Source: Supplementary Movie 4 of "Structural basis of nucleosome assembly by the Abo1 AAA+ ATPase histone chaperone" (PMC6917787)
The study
The authors purify Abo1, a fission yeast AAA+ ATPase histone chaperone of the ATAD2 family, and test in vitro what it does to histones H3–H4 and DNA, using single-molecule imaging and structural methods.

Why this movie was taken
It is a cell-free, single-tethered DNA curtain assay. Lambda DNA molecules are anchored by one end to a lipid bilayer, lined up at nanofabricated chromium barriers and stretched by buffer flow. Without flow, DNA recoils out of the thin layer lit by TIRF. Red is Cy5 on H3–H4; DNA is not shown in a separate colour. H3–H4 was first loaded with another chaperone, yeast CAF-1, and washed; 5 nM Abo1 was then injected and movies were taken after 15 min, with lasers off during injection and incubation. Supplementary Movie 3 shows H3–H4 deposition with CAF-1. Single panel; no labels, clock or scale bar in the frames shown. Frame interval, nucleotide and timing of any flow switching are not stated for this movie.

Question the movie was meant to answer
What does the Cy5–H3–H4 signal on DNA look like after incubation with Abo1, and does it differ from that without Abo1?

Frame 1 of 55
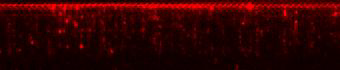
The system is a cell-free version of the first step in nucleosome assembly: placing H3–H4 on naked DNA. Each lambda DNA, about 48.5 kb, is held at one end by the lipid bilayer and collects with its neighbours at a chromium barrier, where buffer flow can stretch it along the surface. CAF-1, which in cells deposits H3–H4 behind replication forks, loaded the Cy5–H3–H4 here. Abo1, a AAA+ ATPase that works as a hexameric ring, was then given 15 minutes to act. It could in principle add, move or remove histones, but free histones had been washed away, so loss or redistribution is easier to test than new loading.

H3–H4 is still present in this first frame. Discrete Cy5 spots of unequal brightness lie downstream of the barrier, some in faint streaks along the flow axis, as expected if histones sit at many sites on stretched DNA. The intense line at the barrier probably combines histones near the tethers with protein stuck to the chromium, so it is poor evidence for loading. One frame cannot separate DNA-bound H3–H4 from histone adsorbed to the bilayer; spots that vanish when flow stops and return with it would be DNA-bound. Any effect of Abo1 needs comparison with the movie without it.

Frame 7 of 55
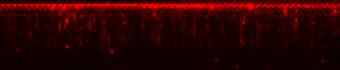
H3–H4 stays in place for most of this interval, then begins to be carried toward the tethers, most likely because flow has weakened or stopped and the DNA is starting to recoil. Up to frame 6 the brighter Cy5 spots keep their positions apart from small jitter, so H3–H4 shows no clear sliding or progressive loss after its time with Abo1. By frame 7 about a third of the curtain's Cy5 signal has gone and many spots have smeared into faint streaks along the flow axis, while the barrier line remains bright, arguing against a general drop in illumination.

Several clusters that can still be followed, from close to the barrier to near the outer edge, all lie closer to the barrier than one frame before. Shared movement toward the tethers is what slack DNA should produce; bleaching or stripping by Abo1 would remove spots one at a time and in place. A few spots stay sharp at their old positions, including some beyond the main field of DNA, and are probably histone stuck to the surface. Return of the lost signal with flow would confirm this.

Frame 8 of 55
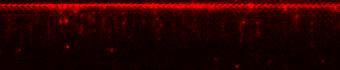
The DNA is still recoiling and carries its H3–H4 toward the tethers and out of the TIRF layer. Well under half of the curtain's Cy5 signal now remains; the faint streaks left in the last frame have thinned or gone, most clearly in the outer part, while the barrier line is as bright as before. A loss spread over two frame steps fits slack, thermally moving DNA better than unbinding, which would strike individual spots at independent times.

Several compact spots hold their positions, including those at and beyond the outer edge of the curtain, so they are best read as histone adsorbed to the surface. Nearer the barrier, two spots now sit side by side. One is a steady spot present throughout; the other is most likely a bright H3–H4 cluster from about halfway along its DNA, which was already nearer the barrier at frame 7 and has now drawn level. That makes it a direct tracer of the shortening DNA, and no sign that Abo1 split or moved a histone cluster. Whether the faded H3–H4 is still bound can be judged only if flow returns.

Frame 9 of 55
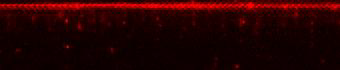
The recoil is complete in the outer curtain and well advanced nearer the barrier. The outer part has lost its Cy5 streaks, leaving the compact spots that have held position since before the fade, which fits histone stuck to the surface. About a quarter of the curtain's signal remains, close to the barrier, where slack DNA is tethered and its H3–H4 can still lie in the thin TIRF layer.

Of the side-by-side pair there, the steady spot stays in place. Its neighbour is gone from that position and only faint signal remains nearer the barrier, as expected if that H3–H4 cluster is still retracting. A little farther along the barrier, a short streak brightens slightly closer to the tethers than the faint signal seen there one frame ago; it is probably another cluster riding in on slack DNA, though compression may affect its brightness. Neither change shows Abo1 removing or transferring H3–H4. Several other near-barrier spots hardly move. They could be adsorbed histone or H3–H4 close to a tether, so survival without flow does not by itself identify them.

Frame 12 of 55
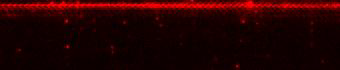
The recoil is finishing close to the tethers, where H3–H4 is being gathered. The short Cy5 streak of the last note lies closer to the barrier one frame later, then fades and is gone by frame 12. The cluster that had drawn level with the steady spot is seen faintly at frame 10 at the barrier's edge, about a quarter of its original distance from it. Movement toward the tether followed by loss is what H3–H4 riding on slackening DNA should do as it leaves the TIRF layer.

The barrier line also changes. Its upstream edge brightens while the strip just downstream dims, although the fixed spots do not move. DNA without flow is probably coiling to both sides of its tether, bringing its H3–H4 with it, so part of the faded signal collects at the barrier rather than vanishing.

Most compact spots, both near the barrier and at the outer edge, stay fixed, which fits surface-adsorbed histone. One near-barrier spot and one outer spot edge slightly toward the barrier and may be attached to DNA. Nothing here shows Abo1 acting on histones.

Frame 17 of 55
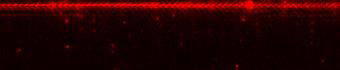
The curtain has settled into what is probably its no-flow state, with the DNA coiled near its tethers. The upstream edge of the barrier keeps brightening until about frame 16, so some H3–H4 is gathered there with the slack DNA, while the rest is probably above the TIRF layer. No set of spots returns through frame 16. At frame 17 faint streaks reappear beside the barrier, about a tenth of the lost signal, and the barrier's upstream edge begins to dim, which may be the first sign of renewed flow.

Most compact spots persist in place. Cy5 is therefore not bleaching fast enough to explain the abrupt earlier loss, which strengthens the recoil reading. Two behave differently: one near the barrier and one near the outer edge creep toward the barrier by roughly 8% of the DNA length over the no-flow period. They are probably H3–H4 on DNA that is partly stuck and drags along the surface, so persistence without flow does not prove adsorption. One faint row of spots along the flow axis stays put and may be H3–H4 on DNA stuck along its length. With most DNA out of view, this interval cannot test Abo1's effect.

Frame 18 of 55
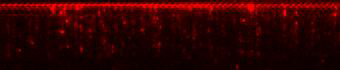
Buffer flow has probably resumed, stretching the tethered DNA along the surface and bringing its H3–H4 back into the TIRF layer. After the faint start one frame ago, nearly all the lost Cy5 signal reappears within this single step, from beside the barrier to well down the curtain, and the upstream edge of the barrier dims as DNA gathered there is pulled straight. This supports the recoil reading: the returning H3–H4 stayed bound to DNA while out of view. New binding is unlikely, since free histones were washed away and separate binding events would not be so synchronous. The loss took longer, as expected if slack DNA coils up by thermal motion, whereas flow pulls it straight.

Most compact spots that stayed visible without flow remain in place among the returning ones, supporting surface adsorption. The near-barrier spot that crept inward is moving out again, so it probably is attached to DNA. H3–H4 therefore remains on DNA at many sites after incubation with Abo1, so Abo1 has not cleared it. Whether Abo1 changed the amount or distribution still needs the movie without it.

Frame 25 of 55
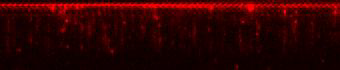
H3–H4 stays bound at fixed sites while the DNA is stretched, and then a second recoil probably begins. Through frame 24 the main Cy5 spots keep their distances from the barrier apart from small jitter, so H3–H4 shows no clear sliding and no stepwise loss after incubation with Abo1. That is the steadiness expected of histones held tightly on DNA, although this window is short and slower exchange would be missed.

At frame 25 many spots dim together into faint streaks along the flow axis, repeating the change at frame 7. One of the brightest H3–H4 clusters fades and lies slightly closer to the barrier, as it should on slackening DNA, while compact spots at and beyond the outer edge stay put, fitting surface adsorption. Since the first loss was reversed, this one is more likely another flow stop than Abo1 stripping histones. A second return would confirm it.

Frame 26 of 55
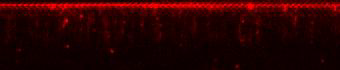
The DNA is probably still recoiling after a second flow stop, drawing its H3–H4 toward the tethers and out of the TIRF layer. Much of the faint Cy5 streaking left in the last frame thins further, mainly in the middle and outer curtain, so the loss again spreads over more than one frame step, as in the first recoil.

Near the barrier, two neighbouring H3–H4 clusters behave differently. The one farther out dims to a faint tail lying closer to the barrier, as expected on slackening DNA, while its neighbour stays in place and looks brighter, so it is probably stuck to the surface. One small spot nearby brightens, but a single frame cannot separate drifting DNA from compression flicker, so neither change shows Abo1 transferring histone.

Compact spots at and beyond the outer edge hold their positions, and the barrier line stays bright. Only a second return would show that the faded H3–H4 is still bound.

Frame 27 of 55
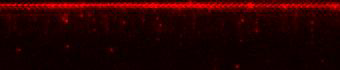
The second recoil now looks nearly complete, with most of the DNA probably slack and its H3–H4 above the TIRF layer. Much of the remaining Cy5 streaking in the inner and middle curtain has thinned or gone, leaving compact spots, so the loss again takes a few frame steps, as in the first recoil.

The neighbouring pair near the barrier gives the clearest case. The faint H3–H4 tail, which lay farther out than its steady partner, now appears as a weak spot closer to the barrier at nearly the same lateral position, while the partner barely moves. H3–H4 riding on a shortening DNA should retract toward its tether like this, whereas released histone would not be expected to. It is one dim cluster blurred by compression, so this is support rather than proof.

Most outer compact spots hold position, although one far-edge spot dims, perhaps by flicker. Abo1's effect on binding still cannot be judged with the DNA out of view.

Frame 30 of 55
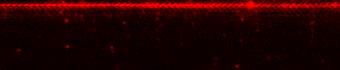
The DNA is probably finishing its second recoil and settling close to its tethers, with most of its H3–H4 above the TIRF layer. The weak member of the near-barrier pair is the best tracer: its Cy5 spot lies closer to the barrier at frame 28, nearly fades at frame 29, and is faintly visible at about the same place at frame 30, while its partner stays fixed. That continues the retraction seen earlier and fits H3–H4 still riding on slack DNA, hovering at the edge of the TIRF layer.

A little farther along the barrier, a diffuse spot shows at frame 29 only. It could be tethered H3–H4 dipping into view or compression flicker, so it is not evidence of loading by Abo1.

Outer compact spots also dim and recover in place, one clearly at frame 28, so a brief dimming there is not histone loss. The faint row along the flow axis persists, as it did in the first no-flow period, again fitting DNA stuck to the surface.

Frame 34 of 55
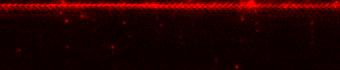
The curtain remains in its second no-flow state, and no set of Cy5 spots returns through frame 34. H3–H4 again gathers at the barrier: its upstream edge brightens to frame 33, as in the first no-flow period, so slack DNA is probably coiling around its tethers with histones attached. The near-barrier spot and the outer spot that crept inward then lie closer to the barrier again too, while the other fixed spots do not move, which fits H3–H4 on partly stuck DNA.

Next to the steady bright spot beside the barrier, a Cy5 spot is only faint at frame 30, emerges at frame 32, is brightest at frame 33 and is weaker but still present at frame 34, without clear travel. Lasting three frames, it is less likely to be pure compression flicker; it is probably H3–H4 on slack DNA dipping into the TIRF layer. A surface-bound cluster changing brightness is also possible, so it does not show loading by Abo1. The weak tracer fades and returns at about the same place, with no further retraction.

One outer compact spot dims after frame 30 and stays dim, perhaps from partial bleaching. Abo1's effect cannot be tested here.

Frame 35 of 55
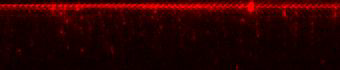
Buffer flow has probably resumed a second time, pulling the slack DNA straight and returning its H3–H4 to the TIRF layer. Within one frame step about half of the lost Cy5 signal is back, as faint spots and short streaks from beside the barrier to the outer curtain, while the upstream edge of the barrier dims sharply as DNA gathered there is drawn out. This is the second return the earlier notes asked for, so the second loss was recoil, not Abo1 stripping histones.

Beside the barrier, the H3–H4 cluster that served as the recoil tracer reappears farther out than its steady neighbour, at about its old distance from the barrier, although its path was not seen. Many returning signals are faint and drawn out along the flow axis, probably because DNA was still extending during the exposure, or from compression.

H3–H4 has therefore stayed bound at many sites through two flow stops. One dim frame cannot show whether every cluster returned, and Abo1's effect still needs the movie without it.

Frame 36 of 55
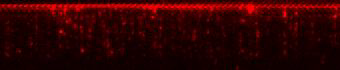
The DNA is now at full extension under the resumed flow, with H3–H4 back in the TIRF layer along its length. Cy5 spots and streaks that were faint or missing one frame ago brighten together, and the curtain's signal is as strong as before the flow stopped. H3–H4 clusters along the curtain lie slightly farther from the barrier than then, by 2–3% of the DNA length in the outer part, so the DNA is probably pulled a little harder just after flow restarts. Histones binding from solution would not appear at so many old positions at once, so the returning H3–H4 most likely stayed on the DNA.

Compact spots at the outer edge stay in place, again fitting surface adsorption. A bright cluster appears at the barrier, while the bright cluster that lay just downstream of this place in both earlier stretched periods is now much dimmer. That H3–H4 has probably come back on DNA that is snagged or looped near its tether. Loading of new histone by Abo1 is a less likely explanation, since none was free in solution.

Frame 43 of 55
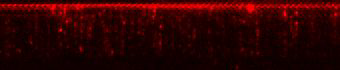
H3–H4 stays on the stretched DNA while the curtain relaxes slightly from its restart extension. The Cy5 spots and rows along single DNA molecules persist through frame 43, with no synchronous retraction like that at a flow stop. Clusters throughout the curtain, including the bright inner one, edge toward the barrier together, and the outer ones move most, by about 2% of the DNA length. That pattern is expected if the whole DNA shortens a little as flow settles; sliding of one histone cluster, or transport by Abo1, would not move all of them.

The curtain's Cy5 signal falls by about a tenth over these frames without any sharp step. Bleaching and the loss of extra extension are enough to explain this, though slow unbinding is not excluded. A faint far-edge spot drops from view late in the interval, but it has dimmed and recovered before, so this is not evidence of loss.

The barrier cluster first noted at frame 36 persists, so it was not flicker. Abo1 drives no obvious clearance or redistribution in this short window; slower effects need the comparison movie.

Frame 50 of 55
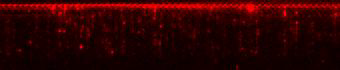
H3–H4 remains on the stretched DNA, and flow probably still holds the curtain extended: Cy5 spots and rows persist from the barrier to the outer curtain, with no synchronous retraction. The slight shortening after the restart has ended by about frame 45, and the curtain as a whole then keeps its length. This is a longer stretched window than the first two, and it still shows no wholesale H3–H4 loss.

The inner H3–H4 cluster dims unevenly and ends slightly farther out. The spot now beside it was faintly present throughout, so the pair is not a cluster that split. One outer cluster moves slightly toward the barrier, to about the distance it had in the first frames, and looks brighter at frame 50; its outer neighbour barely moves, so slight sliding is possible, but the shift is close to the resolution limit.

The far-edge spot that had faded is visible again at the same place, so its loss was only dimming. The curtain's signal weakens by a few percent, perhaps by bleaching, though slow unbinding cannot be excluded. Nothing here identifies Abo1 moving or removing histones.

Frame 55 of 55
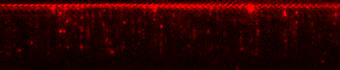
H3–H4 stays on the stretched DNA to the end of the movie. Flow probably still holds the curtain extended, because Cy5 spots and rows persist at similar distances from the barrier with no synchronous retraction. The outer H3–H4 cluster that looked brighter at frame 50 dims within one frame, fluctuates, and ends about where it lay at frame 50, which is also its distance in the first frames, so it shows no continuing slide. The close pair nearer the barrier also dims unevenly but is present again at frame 55, showing that a brief dimming is not unbinding.

Since frame 36 the curtain's signal has fallen slowly, by about a fifth. In Supplementary Movie 3, with CAF-1-loaded H3–H4, a comparable slow decline follows the last return of flow, so bleaching or settling flow can account for most of it without Abo1.

Overall, H3–H4 returns with the DNA after two probable flow stops, so much of it is DNA-bound and not cleared by incubation with Abo1. The 15-minute incubation itself went unseen, so a modest gain or loss of H3–H4 would need spot counts on matched DNA.

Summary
This cell-free system tests whether H3–H4 loaded by CAF-1 stays on DNA after Abo1, a AAA+ ATPase, has acted for 15 minutes. Lambda DNA is tethered by one end, so flow stretches it and brings its histones into the TIRF layer. H3–H4 lies at many sites of unequal brightness, fixed through frame 6. From frame 7 to about frame 12, clusters retract toward the tethers and fade, most likely because flow stops and the DNA recoils; the upstream edge of the barrier brightens as slack DNA gathers there. Signal begins to return at frame 17 and is back at frame 18. A second recoil starts at frame 25, and signal returns over frames 35–36. The DNA is then slightly over-extended and relaxes by about frame 45, while H3–H4 stays on it to frame 55 and dims slowly by about a fifth. Most compact spots that persist without flow are probably surface-adsorbed, but two creep inward and back out with flow. The incubation was not recorded, and times can be given only as frame numbers.

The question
After incubation with Abo1, Cy5–H3–H4 appears as discrete spots, short streaks and rows at many positions along stretched DNA. Its two losses and returns identify much of it as DNA-bound, so Abo1 has not cleared it. Supplementary Movie 3, with CAF-1-loaded H3–H4, looks much the same. Signal there is also lost over several frames and returns over about two, spots come back in a similarly reproducible pattern (correlation before and after flow stops about 0.8 in both), and the stretched curtain dims slowly at a comparable rate (about 1.0% per frame there, 1.4% here, in the last stretched period). No clear difference is therefore seen. The comparison is weak for amount: there is one field each, the DNA molecules are different, and display brightness is scaled differently. A modest gain, loss or shift of H3–H4 during the incubation is not excluded, and resemblance alone would not show that Abo1 is inactive.

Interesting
First, H3–H4 clusters return to nearly their old distances from the barrier after each recoil, from beside the barrier to the outer curtain. Binding probably survives changes in DNA tension without sliding. I am confident of the return, less so of exact positions. Stained DNA and repeated flow cycles with tracked spots would test it.

Second, one near-barrier and one outer spot creep toward the barrier in both no-flow periods, far more slowly than the free DNA recoils, and move out again with flow. They may be H3–H4 on DNA that drags on the surface. So a spot visible without flow is not always adsorbed histone. The movement is repeatable, its cause is a guess; imaging stained DNA at those spots would settle it.

Third, a bright cluster at the barrier appears at frame 36 and is still seen at frame 55, just as a bright cluster slightly downstream becomes much dimmer. The same H3–H4 may have come back on DNA that is snagged or looped. New loading by Abo1 is least likely. Confidence is moderate; two-colour imaging of DNA and labelled Abo1, plus an ATPase-dead mutant, would separate these.

